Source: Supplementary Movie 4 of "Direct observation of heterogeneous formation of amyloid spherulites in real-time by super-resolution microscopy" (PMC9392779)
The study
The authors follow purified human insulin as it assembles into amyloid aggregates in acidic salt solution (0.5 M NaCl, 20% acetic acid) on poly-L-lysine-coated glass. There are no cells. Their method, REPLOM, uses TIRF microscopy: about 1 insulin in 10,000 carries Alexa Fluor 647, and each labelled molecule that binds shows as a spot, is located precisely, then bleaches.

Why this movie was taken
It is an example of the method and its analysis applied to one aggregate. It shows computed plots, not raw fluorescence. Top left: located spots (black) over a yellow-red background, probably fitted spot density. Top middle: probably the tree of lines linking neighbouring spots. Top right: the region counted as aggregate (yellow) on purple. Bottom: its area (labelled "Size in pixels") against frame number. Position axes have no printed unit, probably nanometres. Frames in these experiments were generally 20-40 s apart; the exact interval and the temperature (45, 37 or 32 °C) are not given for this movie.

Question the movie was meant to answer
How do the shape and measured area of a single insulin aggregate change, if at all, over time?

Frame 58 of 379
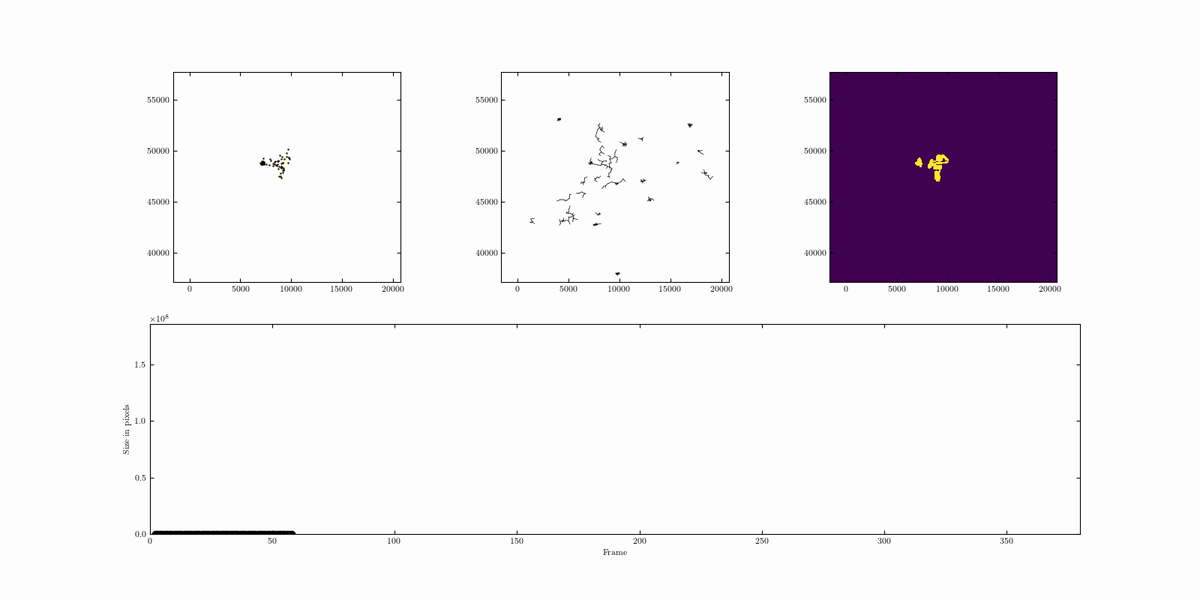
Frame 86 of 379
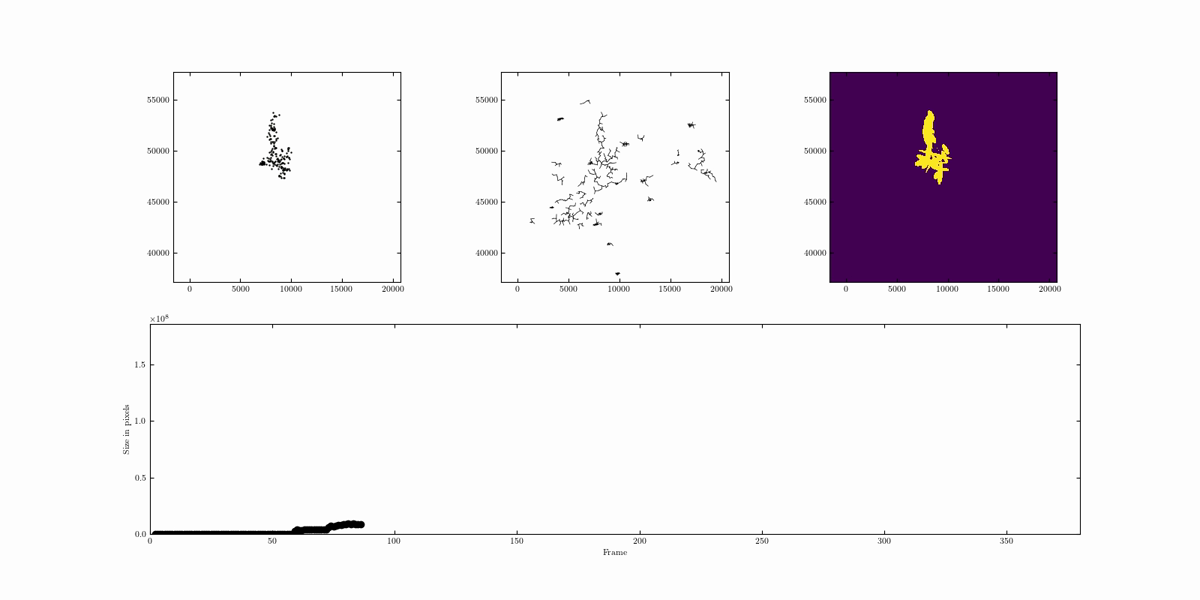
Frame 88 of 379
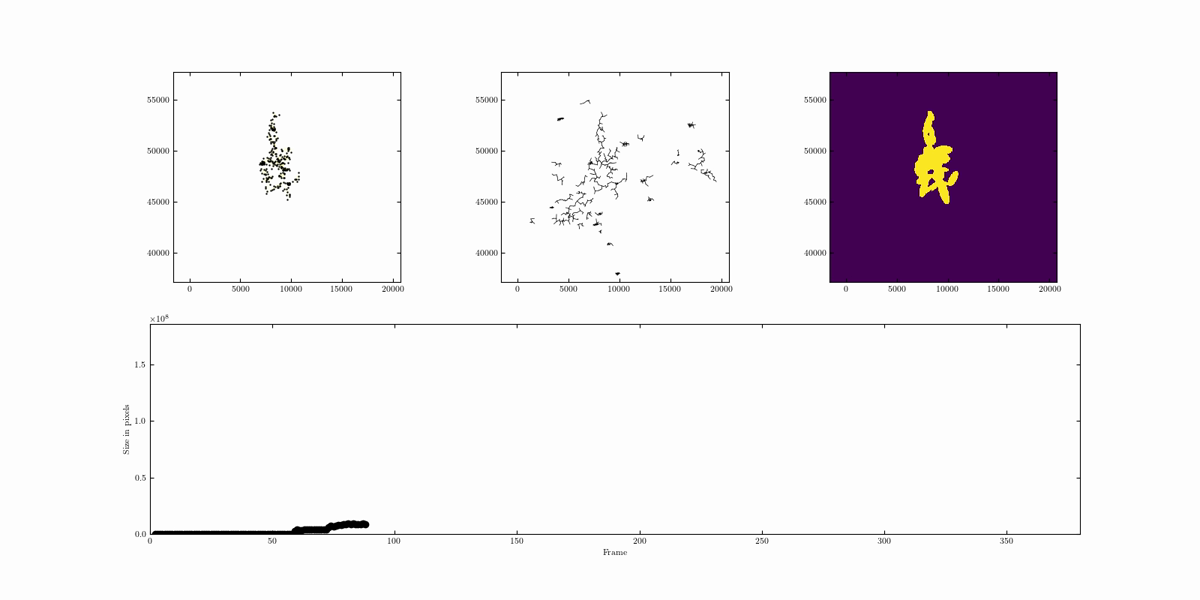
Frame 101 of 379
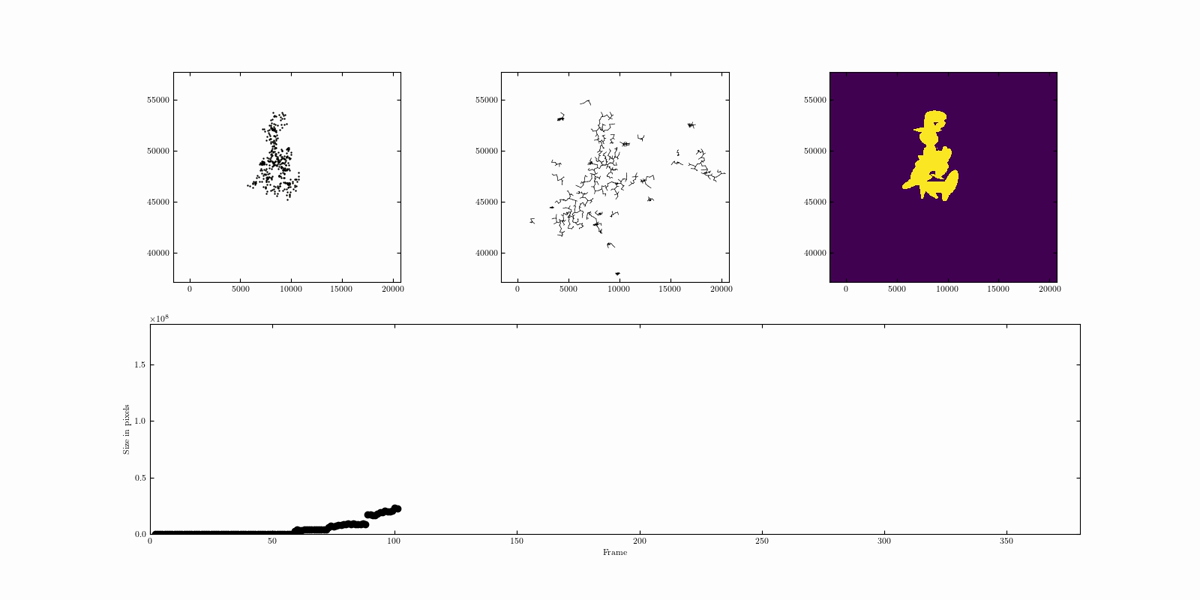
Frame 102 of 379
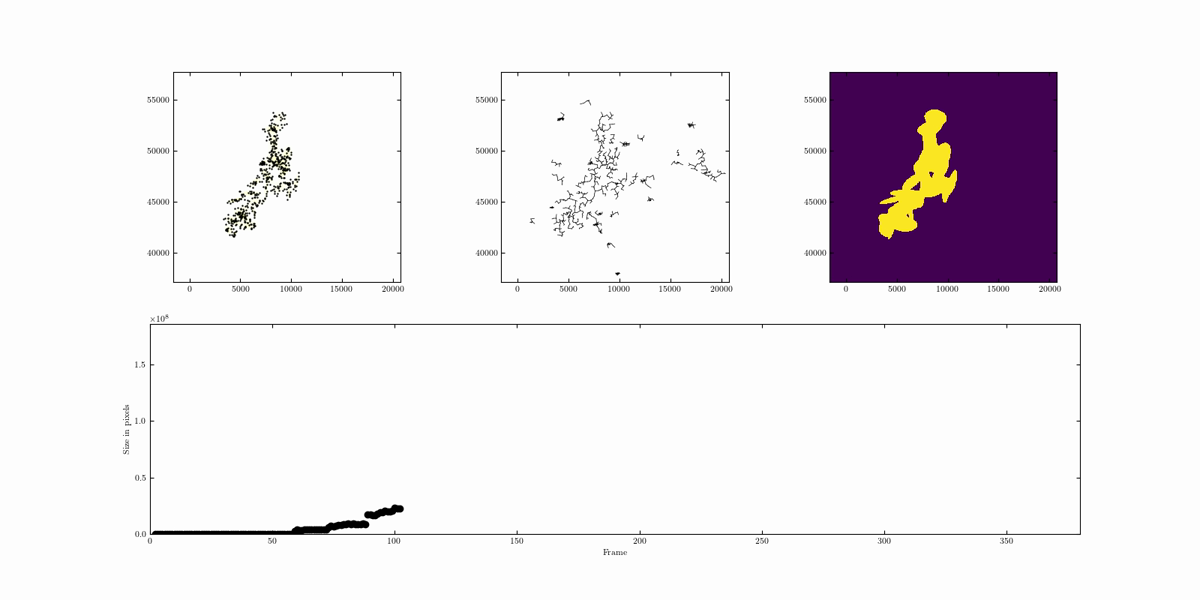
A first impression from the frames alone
The earliest scattered binding already marks much of the aggregate's eventual outline. Seen: by about frames 31-58, small linked groups lie near the future arm, core, lower-left part, far-right group and bottom edge. A compact cluster at the bottom, present by about frame 20, lies where a late lower lobe is filled and counted around frames 315-379. The far-right group also starts early and is reached much later. Inference: these groups may be several nuclei that appeared at nearly the same time. They could also be sparse labels on a wide, thin fibril network already present but invisible at 1 in 10,000 labelling. Either way, growth would be partly the filling of a pre-marked territory rather than spreading from one point. The plotted area was probably chosen from the final aggregate, which would favour this impression. Some early clusters may be repeat detections of one dye.

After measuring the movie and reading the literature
Insulin aggregate joins up from several early patches
The first scattered spots fall inside the final insulin aggregate because the analysis kept only spots that ended up in it, but two early patches do appear to grow in place before being counted with the main body, at the two largest of the eight area steps measured.

First, what could not be tested: whether early spots are denser inside the final outline than on nearby glass. That needs uncropped coordinates, and no tool calls remain.

On screen, the earliest binding does draw the future outline: all 22 of 22 linked groups at frame 58 lie inside the final tree's footprint. It could not have come out otherwise. The authors cut each aggregate from a spanning tree built on all spots of the recording, so early spots on glass that stayed bare were removed. Uncropped reconstructions show such spots by eye, along with a real early excess at the cores. The headline is mainly a product of selection.

What the groups do next is more informative. The bottom cluster, the reader's best example, holds 13 tree pixels at frame 58 and 15 at frame 240, and its surroundings fill no earlier than matched places (246 against 212). It is probably a stuck particle detected repeatedly. The software counted it as the aggregate in frames 28-57; the published curve starts later.

Two patches differ. Lower-left and far right grow in place from frames 32 and 24, and their surroundings fill 76-138 frames before matched places. The statistics are weak: 13 of 18 isolated groups fill early, 5 do not, neighbours are not independent, and the best fill-time p (0.01) fails correction. Outside support comes from a radiating neighbour beside what I take to be this aggregate in Supplementary Fig. 16b and from two seeds fusing in the ThT movie. Separate growing patches were clear in 2 of 4 other movies, and weak or absent in Movies 3 and 5.

The area curve is affected, narrowly. Of eight steps measured, two (frames 102 and 225, the largest in absolute area) bring in these patches, while tree pixels there barely change (380 to 410, 504 to 512). The material was already on the glass. The authors attribute jumps to segmentation and this movie's to sudden deposition; deposition at those two moments is not supported. It remains open at frame 88, where 30% of the tree was new, and most other steps involve young material.

Seen: in-place growth, then inclusion. Untested: physical contact, an invisible linking network, and whether seeds landed or nucleated there. SEMORE already separates overlapping insulin aggregates in time and invokes multiple nucleation sites. What is left is one composite spherulite and a small caution about its growth curve.

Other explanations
(a) Wide invisible fibril network present from the start: about 20%. For: core and lower-left lie along one axis and bridge within about 70 frames; the paper describes linear cores that branch. Against: 5 of 18 groups get no early filling; ThT shows no network between the fusing seeds (one other field, limited sensitivity). The decisive test, dense labelling of this site, cannot be run.
(b) Sudden deposition, the authors' account of the Movie 4 jump: about 15% for the steps at 102 and 225, where few new tree pixels appear; open for step 88 and not individually tested as the cause of the rest. The original arrival of each seed may itself be deposition.
(c) Random glass background later overgrown: favoured for the bottom knot; about 15% for lower-left and far right.
(d) Secondary nucleation from the main aggregate v independent seeds: cannot tell. First frames (24-41) are soon after the core's (10-21). All samples were preincubated (Supp Fig 15 text).
(e) Mixture-model refitting as the source of steps: acknowledged in Methods. Likely for small steps. For 102 and 225 the spot panel also changes: lower-left spots are absent at frame 101 and present at 102; far-right absent at 220 and present at 231 (supplied stills), so grouping changed, not only the fit.
(f) Drift or splicing: unlikely; 96-100% of early tree pixels persist.

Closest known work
PMC10897458 (SEMORE, 2024; opened, passages only) is nearest: it uses time to split spatially overlapping insulin aggregates from REPLOM and calls anisotropic structures consistent with multiple nucleation sites. Left as new: only that one aggregate published as isotropic contains two early satellite patches, and that two of its area steps coincide with their inclusion.
PMC9392779 (source; opened): plots the steps, explains them by segmentation or deposition.
PMC12079458 (2025; opened, passages only): applies SEMORE to 'intertwined structures'; no fusion in the passages returned.
PMC10427646 (abstract only): coalescing nuclei in colloidal crystals, another material.

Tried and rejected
Early tree inside the final outline, 100%: discarded as evidence, since selection guarantees it. Every early group as a nucleus: rejected, 5 of 18 isolated groups show no head start. All area steps as mergers of old patches: rejected, seen at 2 of 8; my first draft said 'mostly'. The NE and NW knots as wholly static: rejected, both roughly doubled between frame 58 and 101 before stalling. Stray marks from blank frames 1-9 affect the a check maps and were excluded in checks. Not run: bare-glass density, time-based re-segmentation of coordinates, Movie 10.

